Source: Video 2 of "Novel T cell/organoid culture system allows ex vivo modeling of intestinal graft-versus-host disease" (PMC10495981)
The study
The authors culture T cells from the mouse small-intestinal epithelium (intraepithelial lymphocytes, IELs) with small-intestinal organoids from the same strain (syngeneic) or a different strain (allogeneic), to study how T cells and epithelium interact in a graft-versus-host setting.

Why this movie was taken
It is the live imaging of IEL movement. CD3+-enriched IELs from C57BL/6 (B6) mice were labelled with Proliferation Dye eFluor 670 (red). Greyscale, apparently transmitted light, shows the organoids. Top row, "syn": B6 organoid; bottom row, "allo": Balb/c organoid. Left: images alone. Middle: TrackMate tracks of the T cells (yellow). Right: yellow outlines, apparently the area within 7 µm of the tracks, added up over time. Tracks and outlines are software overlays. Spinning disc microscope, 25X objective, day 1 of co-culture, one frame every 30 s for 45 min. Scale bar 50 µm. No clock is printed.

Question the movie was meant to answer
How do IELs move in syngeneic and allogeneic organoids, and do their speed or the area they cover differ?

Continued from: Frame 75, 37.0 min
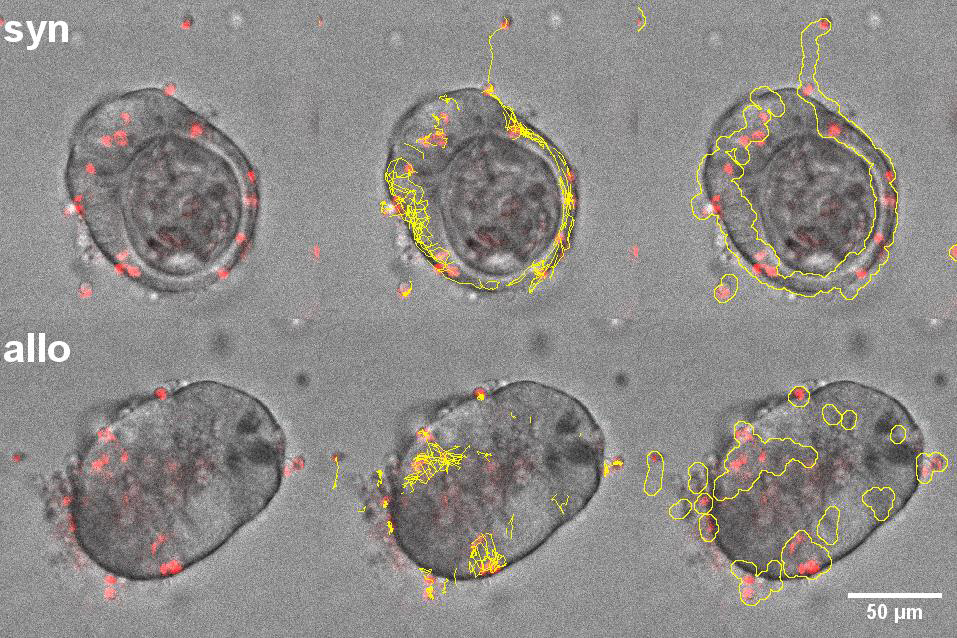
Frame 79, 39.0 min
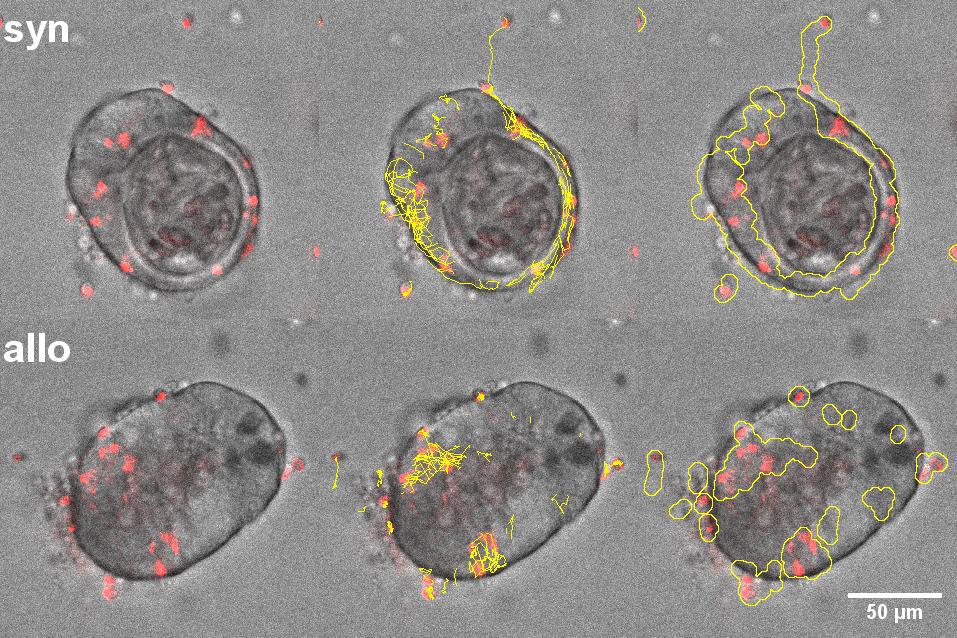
The apparent return of an IEL to the syngeneic epithelium holds up. The T cell that came in from the lower thin-wall edge stays within the wall for two more minutes and creeps about 3 µm toward the bottom, which is hard to explain by a focal shift alone. Its nearest neighbour stretches along the outer side of the wall as it moves 7–8 µm the same way.

In the thick wall, signal at the basal edge resolves into two IELs. One meets a cell descending from above at about 38.5 min, and the other turns inward by 39 min, so patrol extends through the depth of the epithelium as well as around it. The lower pair merges into one compact spot, by overlap or loss from focus. IEL signal gathers again at the upper thin wall, while the escaped cell stays put.

In the allogeneic organoid, upper IELs spread into several separate cells, and the lower edge group parts, with signal shifting inward. Surveyed area barely grows in either organoid, showing that motility and new coverage are now uncoupled.

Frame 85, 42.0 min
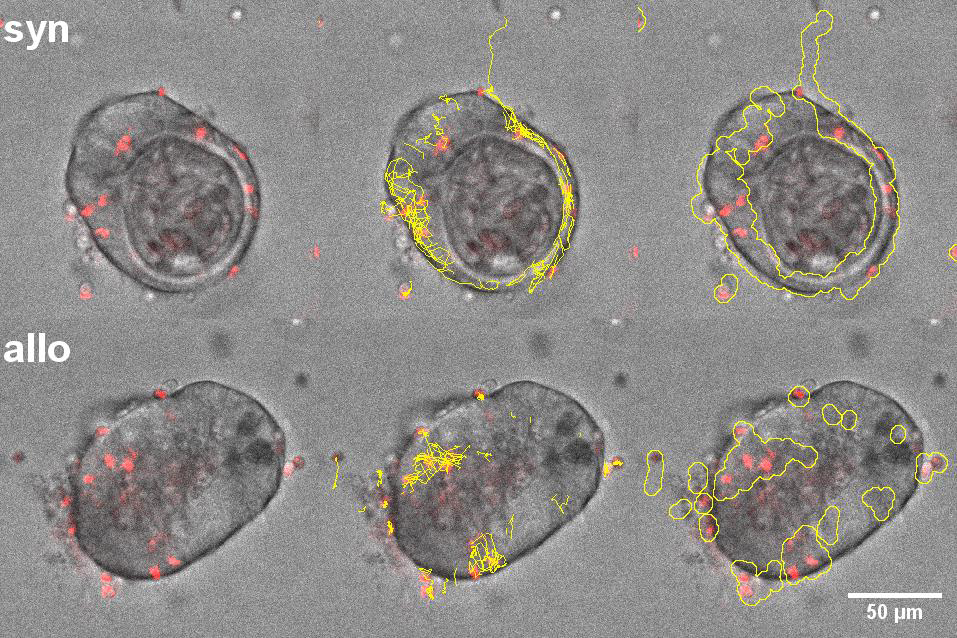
The syngeneic IELs keep changing neighbours within tissue they have already patrolled. On the thin wall, T cells bunch at about 39.5–40 min, then a signal separates from the lower end and runs roughly 15 µm toward the bottom by 41.5 min before slowing. This burst again fits amoeboid stop-and-go crawling, although overlapping cells make exact identity and speed uncertain. The IEL that apparently re-entered fades after 40 min, probably by changing depth, so how long it stays in the wall cannot be judged.

In the thick wall, clustered signal resolves into three IELs, one reaching the basal edge without visibly crossing it. The upper thick-epithelium cells draw together, and the escaped IEL is lost from view.

In the allogeneic organoid, upper interior IELs join around 40–41 min, stretch into a chain and part by 42 min. The lower group leaves two compact cells near the basal edge, with dimmer signal inside. Contacts thus remain brief on mismatched epithelium too, and neither surveyed area visibly expands.

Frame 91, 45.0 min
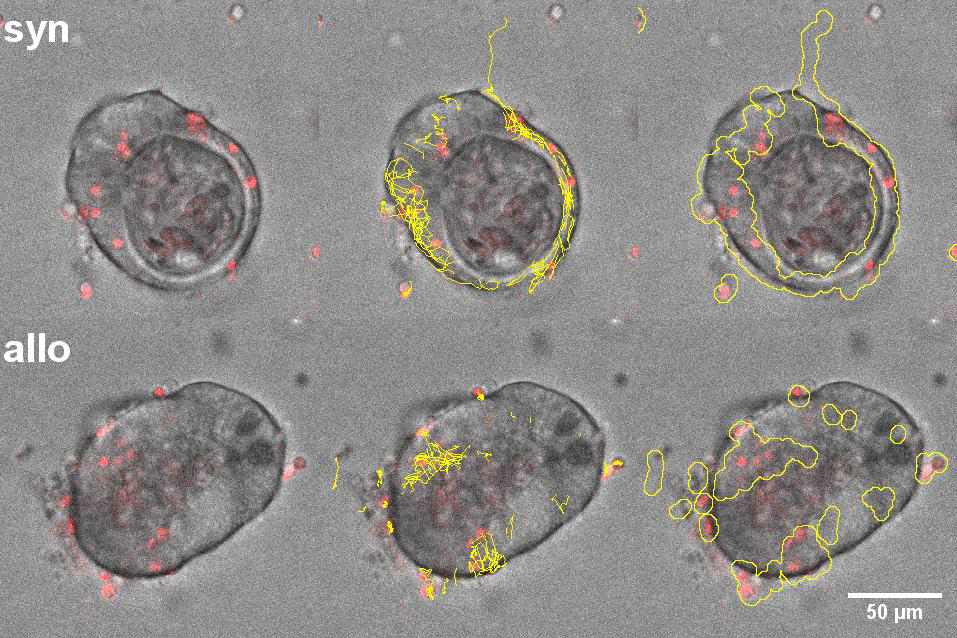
The syngeneic IELs finish the recording still patrolling and crowding. Along the mid thin wall, three T cells shift toward the top, the rearmost signal by roughly 15 µm in 3 min, and a cluster of several IELs builds at the upper end. The exit-point cell fades in place on the basal surface without moving toward this cluster, so a change of depth is more likely than re-entry. In the thick wall, one IEL moves about 10 µm toward the bottom in short steps, while the lower thin-wall signal elongates until 44.5 min, then resolves into two spots.

In the allogeneic organoid, upper IELs gather around 43.5 min, then spread and dim. Two lower IELs stand out about 20 µm inward from the basal edge, while other signal flattens along the edge itself without a clear crossing.

Over 45 min, syngeneic coverage has become a nearly continuous ring, whereas allogeneic coverage remains patchy. Interior IELs nevertheless migrate in both, with overlapping rough speeds. One organoid each, with unequal cell placement and visibility, cannot attribute the coverage difference to MHC mismatch. Both epithelia remain intact and no death dye is present, so any graft-versus-host injury is not visible at this stage.

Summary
IELs patrol the intestinal epithelium by crawling between its cells, so a few T cells can repeatedly check a large surface. In the syngeneic organoid, scattered starting positions (0 min) became strips along the wall by 12.5 min, as IELs moved in both directions, paused, met and parted. From about 21.5 to 26 min, one crossed the basal boundary near the top and lay roughly 35 µm outside by 37 min; a second crossed at the same point by about 29 min and stayed rounded on the basal surface. Another apparently moved back into the wall at 36–37 min. The surveyed areas formed a nearly continuous ring by about 31 min, after which IELs mainly retraced covered tissue. In the allogeneic organoid, interior IELs also crawled, stretched and formed brief clusters (26–27, 40–41 and 43.5 min), but within separate patches. Most cells outside its basal edge barely moved. Amoeboid crawling is the probable mechanism, though no cytoskeleton is labelled. Both epithelia stayed intact, with no visible killing and no death dye to reveal early injury.

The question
Partly. IELs move stop-and-go in both organoids. Tracked interior cells average roughly 3–4 µm/min in each, with faster runs in the syngeneic wall (about 4–7 µm/min); any difference depends on how dim a cell is still followed, so no clear speed difference appears. Covered area does differ: starting from similar values, it reaches about 5,200 µm² in the syngeneic and 4,000 µm² in the allogeneic organoid by 42 min, a near-ring against patches. However, this is one organoid each. Unequal cell placement, the plane of view, cells leaving focus, many static cells outside the allogeneic organoid and drift of the syngeneic organoid by about 7 µm could contribute, so strain cannot be named as the cause. Average speeds need track data from replicate organoids.

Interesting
1. IELs may cross the basal border both ways. Two exits at one point (21.5–29 min) are fairly certain in this view; the return (36–37 min) is less so. Once outside, the first cell moved in step with a nearby unlabelled body, so passive drift may have carried it. Three-dimensional imaging with a labelled basement membrane and tracer beads would separate crossing, crawling and drift. In a similar co-culture, CD103-deficient IELs crawled more slowly inside organoids but crossed the border about as often [PMC8152227], so CD103 may matter more for movement within the epithelium than for exit.

2. IELs repeatedly crowd at the upper thin wall (10.5–12.5, 18.5–20, 38–41 and 45 min), close to the exit point. The recurrence is clear, the cause unknown: a narrow passage, a local chemokine or altered epithelial cells. Mapping wall thickness, epithelial cell types and chemokines, then blocking candidate receptors, could separate these.

3. Most IELs outside the allogeneic organoid, and those beside the syngeneic one, stay nearly still while interior cells crawl. In the similar co-culture, wild-type IELs moved at similar speeds inside and outside but travelled farther inside; very slow tracks were excluded there [PMC8152227]. Epithelial contact may sustain motility, or the still cells may be unhealthy or a different subset. Viability dyes, TCRαβ/γδ and CD103 staining, and IELs in matrix alone would tell.

